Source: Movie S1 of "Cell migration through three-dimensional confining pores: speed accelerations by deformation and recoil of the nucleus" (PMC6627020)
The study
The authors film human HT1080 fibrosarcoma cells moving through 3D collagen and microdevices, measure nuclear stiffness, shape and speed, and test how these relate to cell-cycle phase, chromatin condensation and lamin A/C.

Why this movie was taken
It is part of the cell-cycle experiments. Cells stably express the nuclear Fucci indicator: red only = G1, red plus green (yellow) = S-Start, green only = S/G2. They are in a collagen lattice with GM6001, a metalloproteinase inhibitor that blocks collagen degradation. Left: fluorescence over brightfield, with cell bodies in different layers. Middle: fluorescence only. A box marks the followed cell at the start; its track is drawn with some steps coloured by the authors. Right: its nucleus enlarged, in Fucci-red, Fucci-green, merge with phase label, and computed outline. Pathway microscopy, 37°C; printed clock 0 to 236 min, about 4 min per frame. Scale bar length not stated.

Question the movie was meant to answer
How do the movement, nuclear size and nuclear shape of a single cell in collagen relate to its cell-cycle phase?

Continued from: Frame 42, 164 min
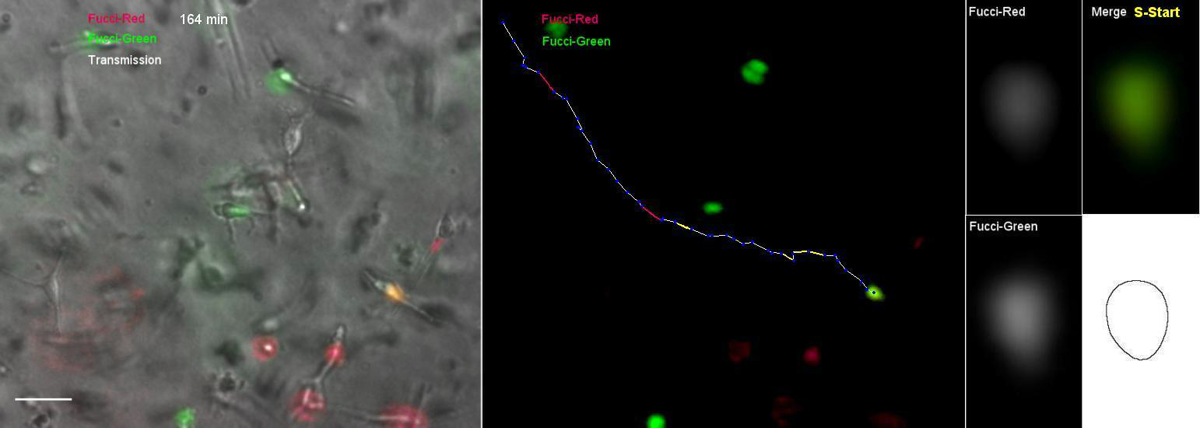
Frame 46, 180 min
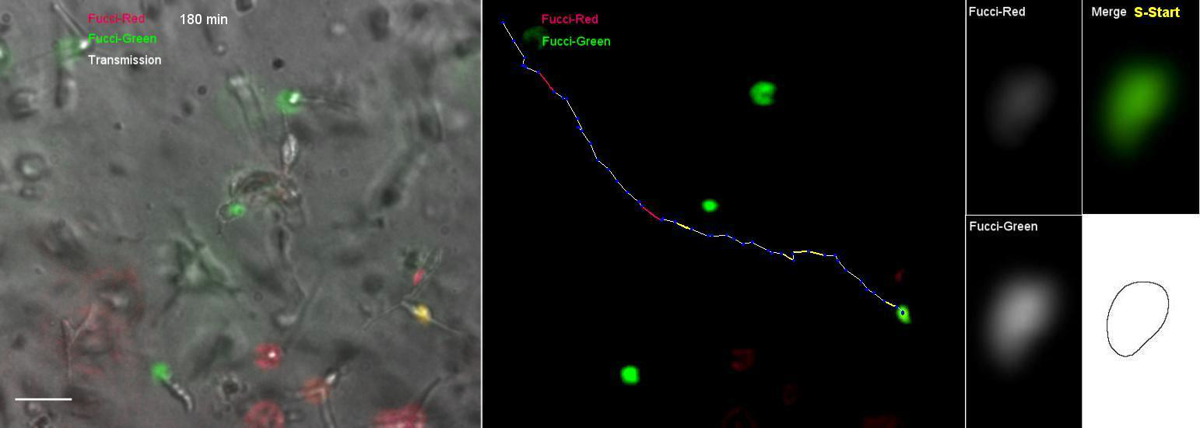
The S-Start cell is probably advancing toward a fully S/G2 Fucci state as its migration winds down. It takes two similar steps, then a shorter one, and stops by 180 min. Its nucleus is a rod at 168 min, shortens with one flattened side across the second step, and is compact by 176 min. By 180 min it is a plain ovoid whose long axis has swung off the line of travel, with no dent, even though the cell barely moves. Squeezing and recoil fit the first part; the final turn may be rotation or an off-axis pull.

In the rod Fucci-green dims at its peak but not in total, so it has mainly spread out, whereas Fucci-red also falls in total. Over the whole interval Fucci-red drops by about two fifths while Fucci-green gains about a tenth. Cdt1-probe destruction therefore now leads the change, rather than geminin-probe accumulation.

A G1 cell's nucleus approaches as the followed cell stalls, though contact in depth is unresolved. Farther back, an S/G2 cell makes lengthening steps, its nucleus rounding by 180 min and a process trailing behind. S/G2 therefore does not preclude rapid migration here.

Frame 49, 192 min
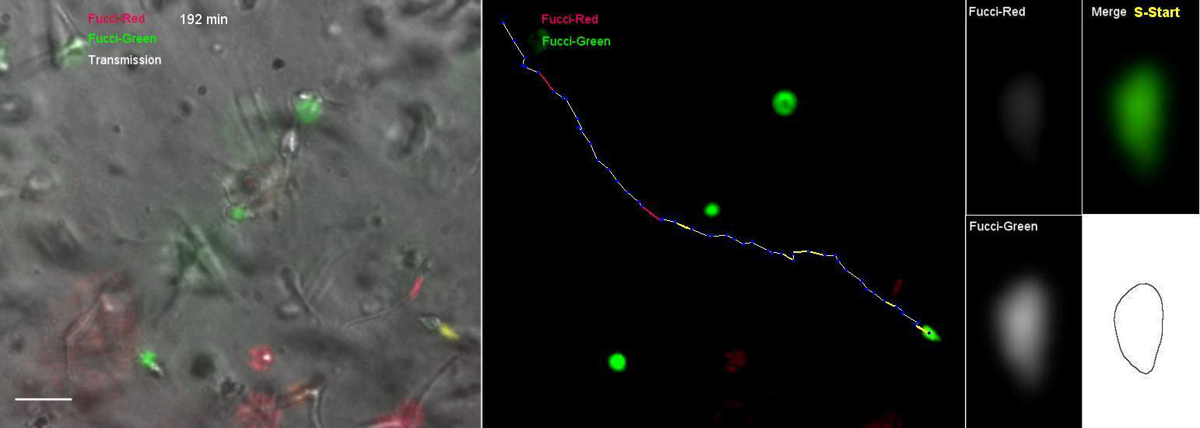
The S-Start nucleus now gives the clearest evidence so far of threading through a narrow gap. The cell takes a long step to 184 min, leaving the nucleus compact and bluntly triangular, then stalls. During this stall, a slender nuclear lobe extends in the direction of travel while the bulk stays round behind it. By 192 min another long step carries the whole nucleus forward as a tapered ovoid. Actomyosin probably pulled the leading nuclear tip into a pore the cell could not widen proteolytically, until the stiff bulk yielded and followed. Rotation alone poorly explains the bulb and narrow neck.

Fucci-red falls overall while Fucci-green largely holds up, favouring Cdt1-probe destruction, though spreading or blur may contribute. The outline shows no sustained growth.

The cell leaves its G1 neighbour behind, so any contact was not a lasting obstacle. Farther back, an S/G2 cell shortens its trailing process while its rounded nucleus advances slowly, consistent with contractile rear retraction.

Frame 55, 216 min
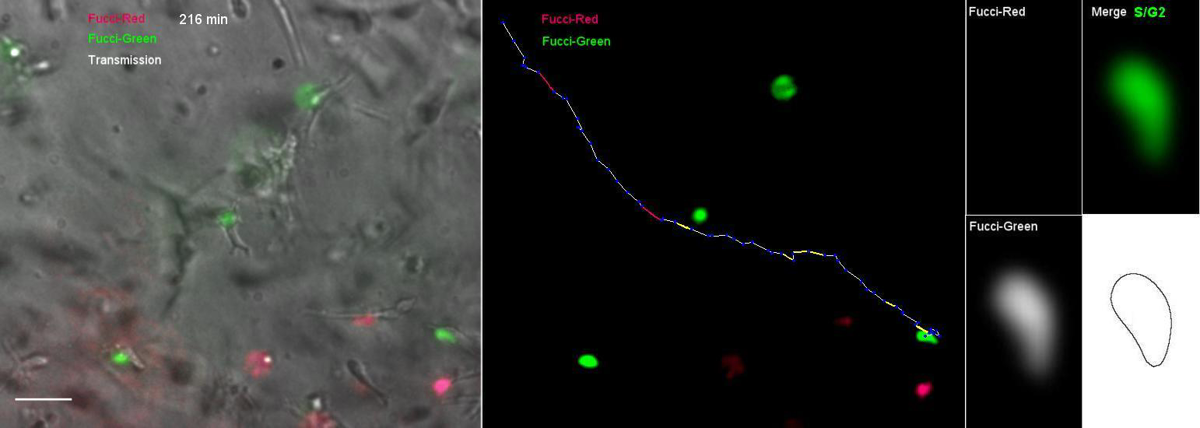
The followed cell completes its switch to the S/G2 Fucci state while stalled in the uncut collagen. Fucci-red fades stepwise and is undetectable by 208 min, whereas Fucci-green gains about a quarter; the authors label it S/G2 from 200 min. G1 neighbours remain clearly Fucci-red, so Cdt1-probe destruction now explains the loss better than blur or spreading. In the original Fucci design, which this red, then double, then green sequence matches, the ligase SCF-Skp2 destroys the Cdt1 probe (PMC10958192).

The cell creeps forward to 208 min, then its nucleus slips back about half its length by 216 min, to about where it was at 192 min. The nucleus stretches into a tapered club during the creep and ends bent around a side dent, consistent with a nucleus pulled against a tight gap and partly recoiling, although rotation is possible. Its outline is about a tenth larger than at 192 min, but still below most early S-Start values, so growth is not shown.

The stall coincides with the phase change, and this cell alone cannot separate the two causes. Another S/G2 nucleus behind keeps moving and elongates by 208 min, so the S/G2 state does not by itself stop a cell. A G1 cell entering nearby makes a long step as its two-lobed nucleus rounds, much as the followed nucleus did in G1.

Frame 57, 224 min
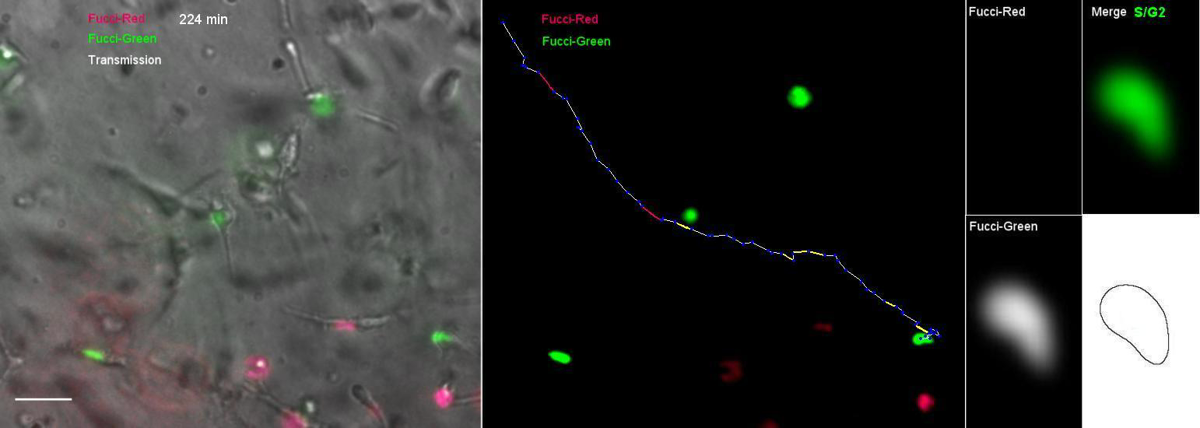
The followed S/G2 cell remains caught in the uncut collagen, its nucleus rocking in place instead of passing through. It edges forward by 220 min, then slips back by 224 min for no net gain, while a thin process still extends ahead. The nucleus keeps its bulk at the rear and a narrow end pointing forward. By 224 min it shortens, the rear broadens and the side dent deepens. Actomyosin probably keeps pulling the tip against a tight gap, and the bulk recoils when tension drops, though rotation could also change this projection.

Fucci-red stays undetectable, confirming the phase switch. Fucci-green brightens at 224 min as the nucleus shortens, so compaction may contribute besides geminin-probe accumulation. A distant S/G2 nucleus brightened one time point earlier, so focus can also shift this signal. The outline mainly changes shape, without clear growth.

One S/G2 cell farther back keeps advancing as its nucleus narrows, trailing a process, while other S/G2 nuclei make little progress. A G1 cell meanwhile draws its nucleus along its own process. S/G2 cells can therefore still move here, but whether phase or local resistance holds the followed cell stays open.

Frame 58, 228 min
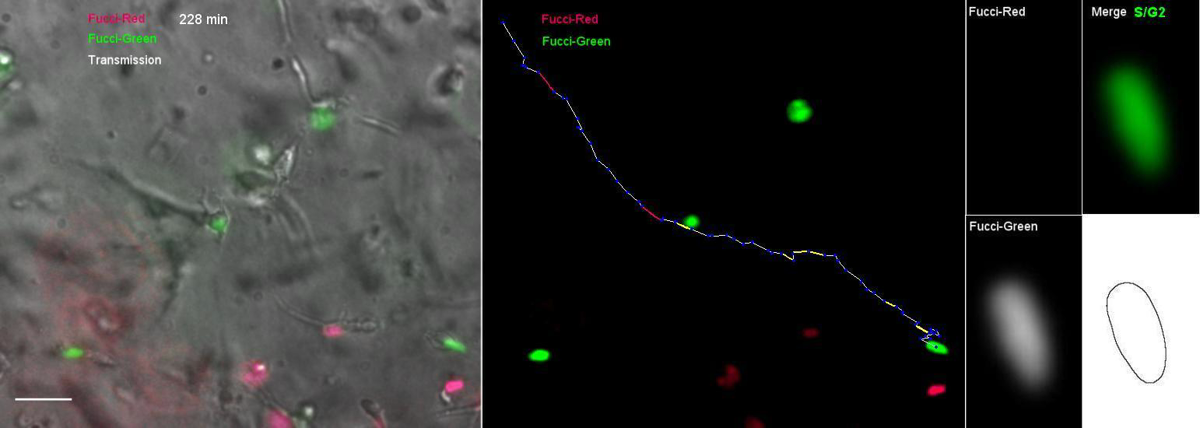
The followed S/G2 nucleus lurches forward by about half its length and stretches into a smooth, slender ovoid, but it only regains the position it held at 208 min. The broad rear and side dent of 224 min disappear together, as expected if actomyosin pulled the lagging bulk up against or past a local obstacle. Rotation could also hide the dent, but would not explain the advance. One such step cannot show that the stall is over, though it does show that an S/G2 cell still pulls its nucleus forcefully through uncut collagen. The whole field shifts slightly at the same time, mostly across the line of travel, so drift does not account for the forward component.

Fucci-red stays undetectable, while Fucci-green dims as the nucleus lengthens. That supports compaction or focus as contributors to the brightening at 224 min. The outline is narrower and longer, with no clear growth.

Farther back, another S/G2 cell takes a longer step the opposite way, its nucleus shortening slightly. The adjacent G1 nucleus elongates as it shifts forward and toward the followed cell. Movement with nuclear reshaping thus occurs in both phases.

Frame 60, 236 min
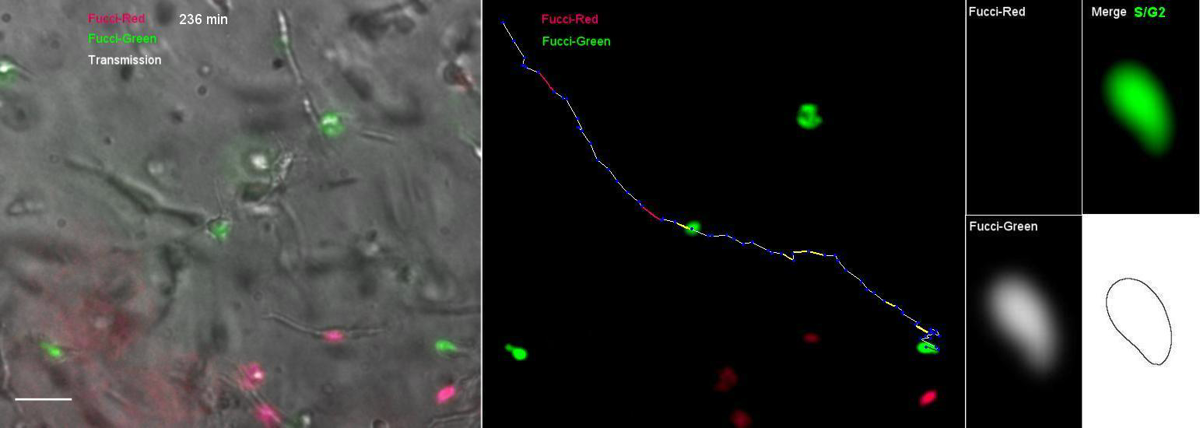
The followed S/G2 cell is still held at its tight spot. Its nucleus stretches further while edging forward to 232 min, then slips back about half its length by 236 min. As it slips, it shortens into a broad rear with a narrow end still pointing forward and a shallow dent. Allowing for a slow drift of the whole field, the nucleus ends within a small fraction of its length of where it was at 192 min. It was therefore probably pulled taut against a constriction and recoiled when tension dropped. The adjacent G1 nucleus slips rearward over the same interval, having also shifted forward with it by 228 min, while more distant cells do neither. The pair may share a tensed patch of collagen, although their sideways movements differ, drawing them together and then apart.

Fucci-green brightens as the nucleus compacts, and Fucci-red stays undetectable. The wider outline again reverses a slender one and shows no growth.

The distant S/G2 cell keeps moving, but slows as its rounded nucleus sends a narrow-necked lobe forward, much like the followed cell at S-Start. Threading through gaps therefore recurs across phases, and this movie alone cannot link the late stall to S/G2.

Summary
HT1080 cells in collagen they cannot cut must fit their nuclei through existing gaps. The followed cell keeps a thin process ahead while its nucleus follows unevenly, probably pulled by actomyosin and resisted by the matrix. In G1 (0–76 min), with Fucci-red alone detectable until about 76 min, it travels persistently, its nucleus turning two-lobed at 20 and 72 min and compact after the next long step. Fucci-green then accumulates, clearly from 132–144 min. Through S-Start (80–196 min) the cell keeps advancing in stalls and surges, passes an S/G2 neighbour (124–144 min) and threads a narrow nuclear lobe forward before 192 min. Fucci-red falls, most clearly from 164 min, and is undetectable by 208 min, consistent with Cdt1-probe destruction. In S/G2 (200–236 min) the nucleus rocks forward and back, alternately stretching and shortening as though held at a tight spot, and ends where it was at 192 min once field drift is removed. No division is seen.

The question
Partly. Movement declines along the sequence: mean 4 min steps are about 14, 11 and 7 pixels in G1, S-Start and S/G2 (one nucleus is roughly 22 long), and net progress is 13, 10 and almost none per step. But the stall begins at the end of S-Start, lasts about 40 min and occupies one site, and another S/G2 cell keeps moving, so this cell cannot separate phase from local resistance. Phase deserves weight: in the companion Movie S2, six chosen S/G2 nuclei took steps about half as long as six G1 nuclei and were about a quarter larger, although the authors selected them. In another cell type, G1 cells also moved faster and straighter along aligned collagen (PMC5997297). Here the outline averages about 14% larger in S/G2 than in G1, yet G1 values alone vary nearly twofold within the hour and the nucleus was back at its G1 size at 176–196 min, so growth is possible but not shown. Nuclear shape changes within minutes in every phase: bent at 84 min, broad at 128, tapered at 192 and 236.

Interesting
1. The two-lobed nucleus becomes compact within about 4 min (20–24 and 72–76 min), each time across one of the longest steps. This could be elastic recoil after passing a constriction. Yet equally long steps occur while the nucleus elongates or stays tapered (0–4, 32–36 min), and step length does not track elongation change overall, so it is one mode among several. Moderately sure, as collagen is unresolved and rotation possible. Test with 3D nuclear imaging plus collagen reflection, with and without lamin A/C knockdown or myosin inhibition.

2. The followed S/G2 nucleus and an adjacent G1 nucleus shift forward together by 228 min and back together by 236 min, while distant cells do not and field drift is too small. They may share a patch of tensed collagen, so one cell's pull could move another. Low confidence, from two steps, and their sideways movements are opposite. Test by tracking fibrils or embedded beads while laser-cutting one cell's process.

3. Both probes coexist for roughly two hours (76 to about 204 min). Some overlap is expected: in original-type Fucci the Cdt1 probe is removed by SCF-Skp2, and double-positive cells have DNA contents from unreplicated to replicated (PMC10958192). The overlap thus probably includes part of S phase; whether confinement prolongs it is unknown. Test with PCNA foci, comparing confined and unconfined cells.

